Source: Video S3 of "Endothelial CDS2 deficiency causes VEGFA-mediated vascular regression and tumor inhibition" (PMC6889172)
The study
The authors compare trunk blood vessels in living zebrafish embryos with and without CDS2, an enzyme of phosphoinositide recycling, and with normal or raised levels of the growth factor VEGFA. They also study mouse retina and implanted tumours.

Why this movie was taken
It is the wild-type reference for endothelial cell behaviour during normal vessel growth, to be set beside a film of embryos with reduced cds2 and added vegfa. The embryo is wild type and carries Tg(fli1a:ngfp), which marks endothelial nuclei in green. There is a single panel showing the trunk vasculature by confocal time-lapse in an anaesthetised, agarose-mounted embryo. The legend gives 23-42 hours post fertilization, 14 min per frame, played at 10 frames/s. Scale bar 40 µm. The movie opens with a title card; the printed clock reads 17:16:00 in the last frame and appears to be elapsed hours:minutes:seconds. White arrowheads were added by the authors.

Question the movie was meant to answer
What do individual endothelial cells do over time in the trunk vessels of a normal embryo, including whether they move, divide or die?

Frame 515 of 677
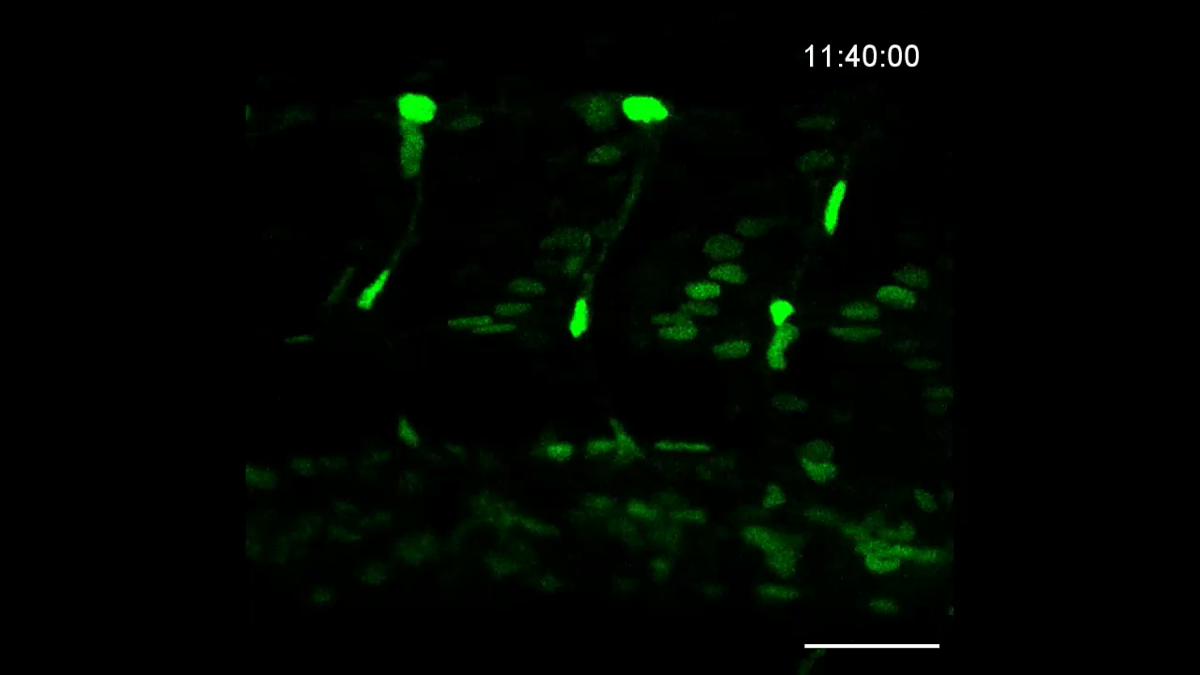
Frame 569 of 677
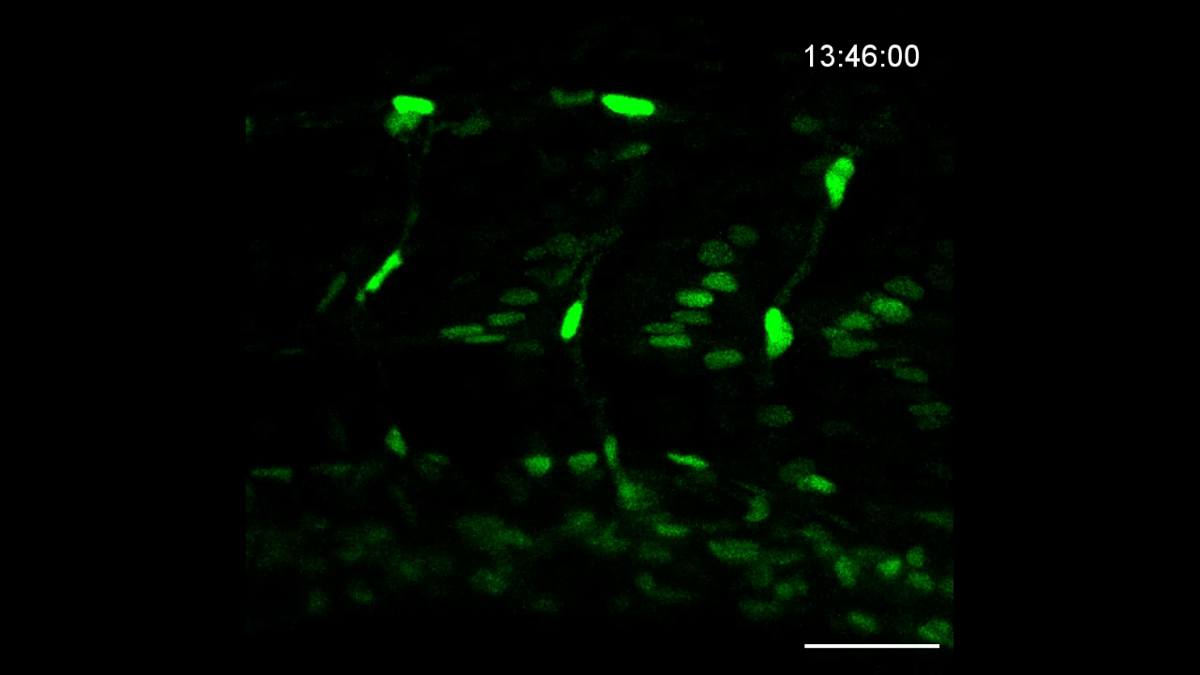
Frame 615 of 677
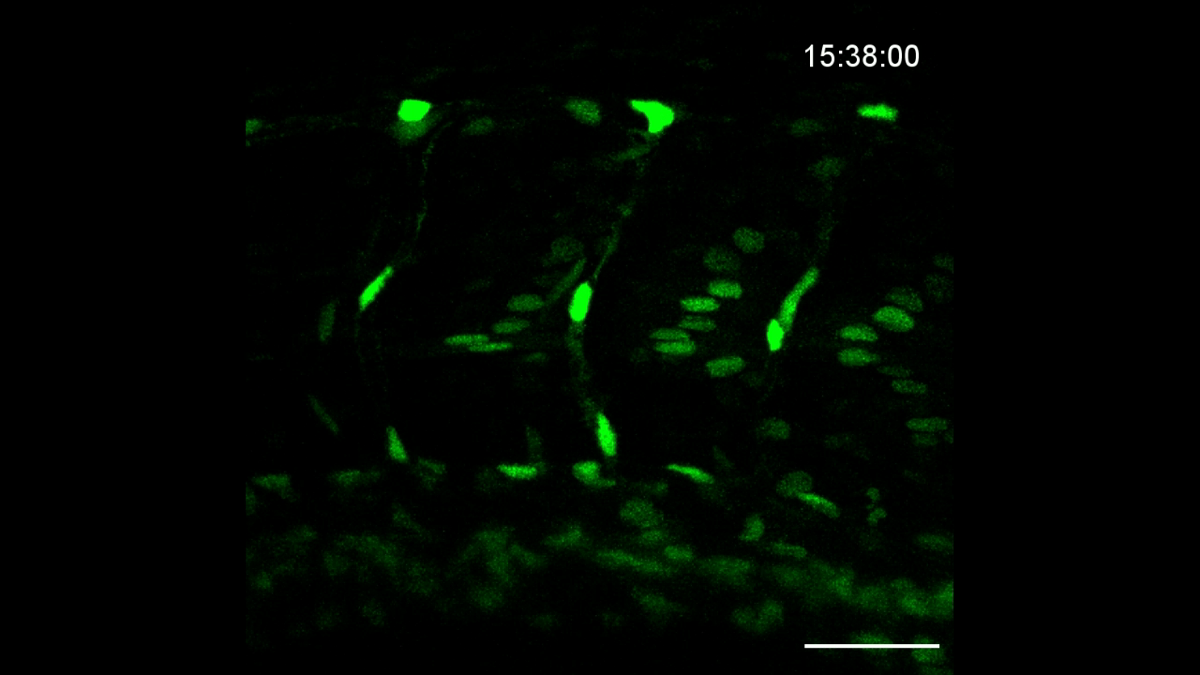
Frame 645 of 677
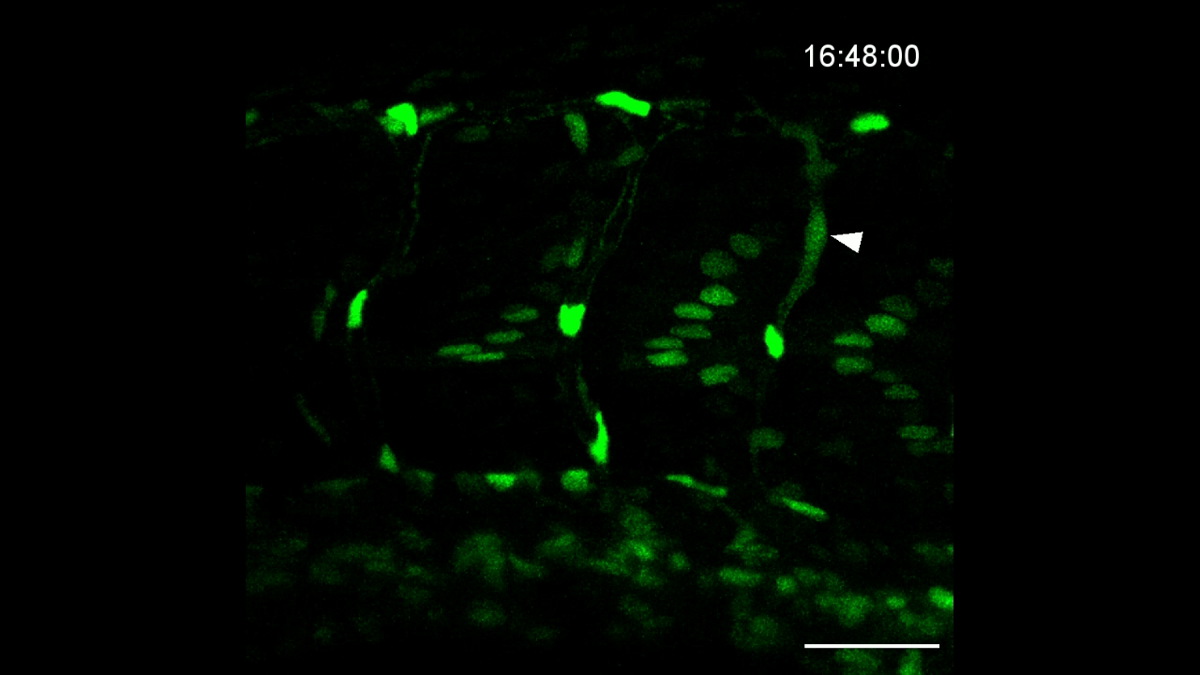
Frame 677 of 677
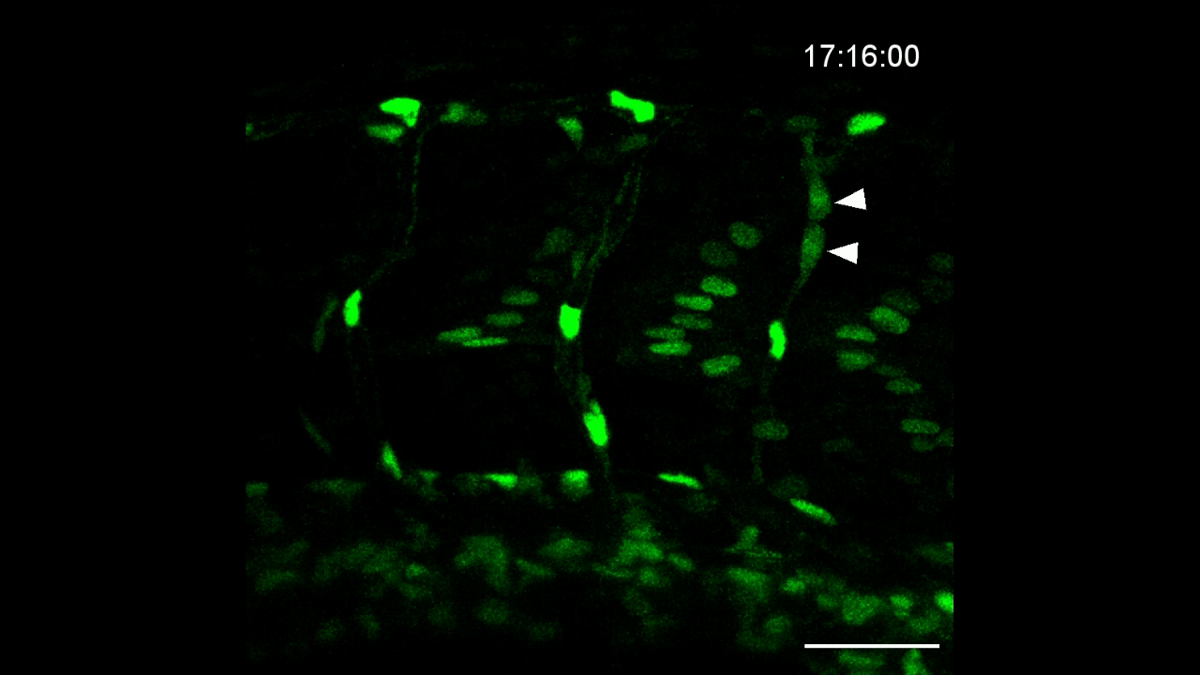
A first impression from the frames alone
The cell entering the third sprout from below may have divided across the aortic roof, not only squeezed through it. Frames: at 12:50 GFP is spread along an oblique path from the stem to beneath the roof. At 13:32 it forms a broad, soft-edged triangular mass under the roof. At 13:46 and 14:00 there are two lobes joined by a neck. By 14:42 a bright nucleus sits in the stem, and a dim round nucleus lies below the roof and is still there at 15:38. My notes read this as one hourglass nucleus squeezing upward. However, I read a similar diffuse triangular mass on the aortic roof at 04:40 as mitotic entry. The surviving lower nucleus is what a division leaving one daughter in the parent vessel and one in the sprout would produce. Known: in zebrafish, some venous cells divide as secondary sprouting begins, and the daughters take different fates. Inference: this could be such a division, a squeezing nucleus passing a bystander, or a remodelling aortic cell.

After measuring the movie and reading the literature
One nucleus enters sprout; no division seen
In the single event studied, at the foot of one growing vessel in one normal zebrafish embryo, what looked like a cell dividing across the aorta's roof is better explained by two separate nuclei already present, one of which ends up in the vessel while the other is left below.

What could not be done: the file is a flat projection, so the two nuclei cannot be followed in depth, and there is no arterial or venous marker. Two-dimensional tracking failed at 13:18-13:32, when they overlap. This is one event in one sprout of one embryo.

The first reader saw a nucleus enter the third sprout from below, leaving a second under the aortic roof, and asked whether one cell had divided across the roof. The images are as described: an oblique band, a soft mass, two lobes with a neck, then a bright nucleus in the stem and a dim round one below.

The division reading is not supported. In 11 of 11 time points from 10:02 to 12:22 two bodies were already there, one straddling the roof and one below, separated by a nearly black gap. Two before and two after need no division. In 4 of 4 divisions marked by the authors GFP escapes and floods the cell, followed by similar daughters; here there is no flooding, and the final nuclei are unlike, about 500 pixels and bright against 700-1000 and dim. As lower signal fell from 0.91 to 0.43, stem signal rose from 0.03 to 0.32. Against this, the peak relative to a roof nucleus dipped from about 0.96 to 0.73, and the area test separated only 2 of 4 real divisions from the event. I leave division at about 7%.

Which nucleus went up is open. A large dim nucleus lay under the roof until 09:48 and vanished as the straddling body appeared; the foot emptied at 13:04-13:32 and a large dim nucleus was again below. An exchange fits best (about 50%): the aortic cell backed out and the deeper one replaced it. A bounce beside a bystander is nearly as possible (about 37%). A one-sided dim halo supports exchange at 3 time points but is absent at 13:04 and not specific.

The setting is known. Around this stage vein-derived sprouts join intersegmental vessels, often where one cell links the vessel to the aorta (PMC6737902), and venous cells displace arterial ones (PMC6294260). The stem cell's late tail below the roof suggests a venous link without proving it. The precursor division the reader recalled occurs in the vein.

The source text read uses this film for proliferation only; Figs 1, 4, 6, 7, S1 and S6 do not show it. No other movie is a fair replicate; 2 of 2 other feet inspected show nothing similar. The original z-stack would settle exchange against bounce.

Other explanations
1. Bounce with bystander (about 37%): the straddling nucleus slid down, overlapped the lower one and returned. For: same stem re-entered; tracking cannot exclude it. Against: both nuclei would have to swap size and brightness: lower peak/reference about 1.0-1.6 before, 0.43 after.
2. Division across the roof (about 7%): For: relative peak dips 0.96 to 0.73; sampling is 14 min; event area change (up to about 1.2x) is like 2 of 4 real divisions; the scene is crowded. Against: two bodies in 11 of 11 prior time points, no flooding against 4 of 4 controls, unequal products.
3. Projection overlap only, no nucleus crossing the roof (about 4%): Against: stem nucleus appears at 13:46-14:14 and stays to the last frame.
4. Drift or circulating cells (about 2%): Against: bodies stay for hours; neighbouring roof nuclei hold position.
Exchange and bounce are the two forms of the kept claim. The first reader's mitosis analogue at 04:40 is doubtful: in the one crop inspected the roof nucleus stays compact and bright (p99 194-218) with no matched pair.

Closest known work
Nearest: PMC6737902 (opened; Geudens 2019): same place and stage. Most future veins join the aorta by a single cell at the base when the vein-derived sprout connects; three-way connections resolve; cells in future veins move dorsally, those in future arteries stay or move slightly ventrally. Left as new: at most one possible nucleus-by-nucleus exchange at the root, inferred from 1 event.
PMC6294260 (opened by keyword; Weijts 2018): venous cells migrate from the cardinal vein into intersegmental vessels and displace arterial cells; some divide; original cells go to the dorsal vessel. Differs: here the displaced nucleus may fall back to the aorta; no venous marker.
PMC7904002 (opened) and PMC8205915 (opened): describe, citing Koltowska 2015, an asymmetric precursor division in the cardinal vein at about 32 hpf with one daughter staying; this is the reader's idea. Differs: not across the aortic roof, and no division is seen here.
PMC4610218 (opened): mitotic rounding and symmetric furrowing in tip (n=15) and unlumenised stalk (n=10) cells; not seen here.
PMC4275597 (abstract only): backward migration of tip cells in fin regeneration.

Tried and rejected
Summed GFP of both lobes over a roof reference: 2.1-4.0 before, 1.8-2.7 during, 2.3-3.2 after; too affected by scaling, orientation and saturation to count nuclei. Flooding area as a mitosis test: separates only 2 of 4 controls. Tracking through the overlap: failed in both directions. Halo side-to-side test: positive at 13:18-13:46, negative at 13:04, confounded at 12:08, unusable at 14:00 because the core shifted. First control crops missed the third-sprout and last divisions and cut the fourth; redrawn. Clock crops blank. Two literature searches for root-cell retreat or exchange found nothing closer.

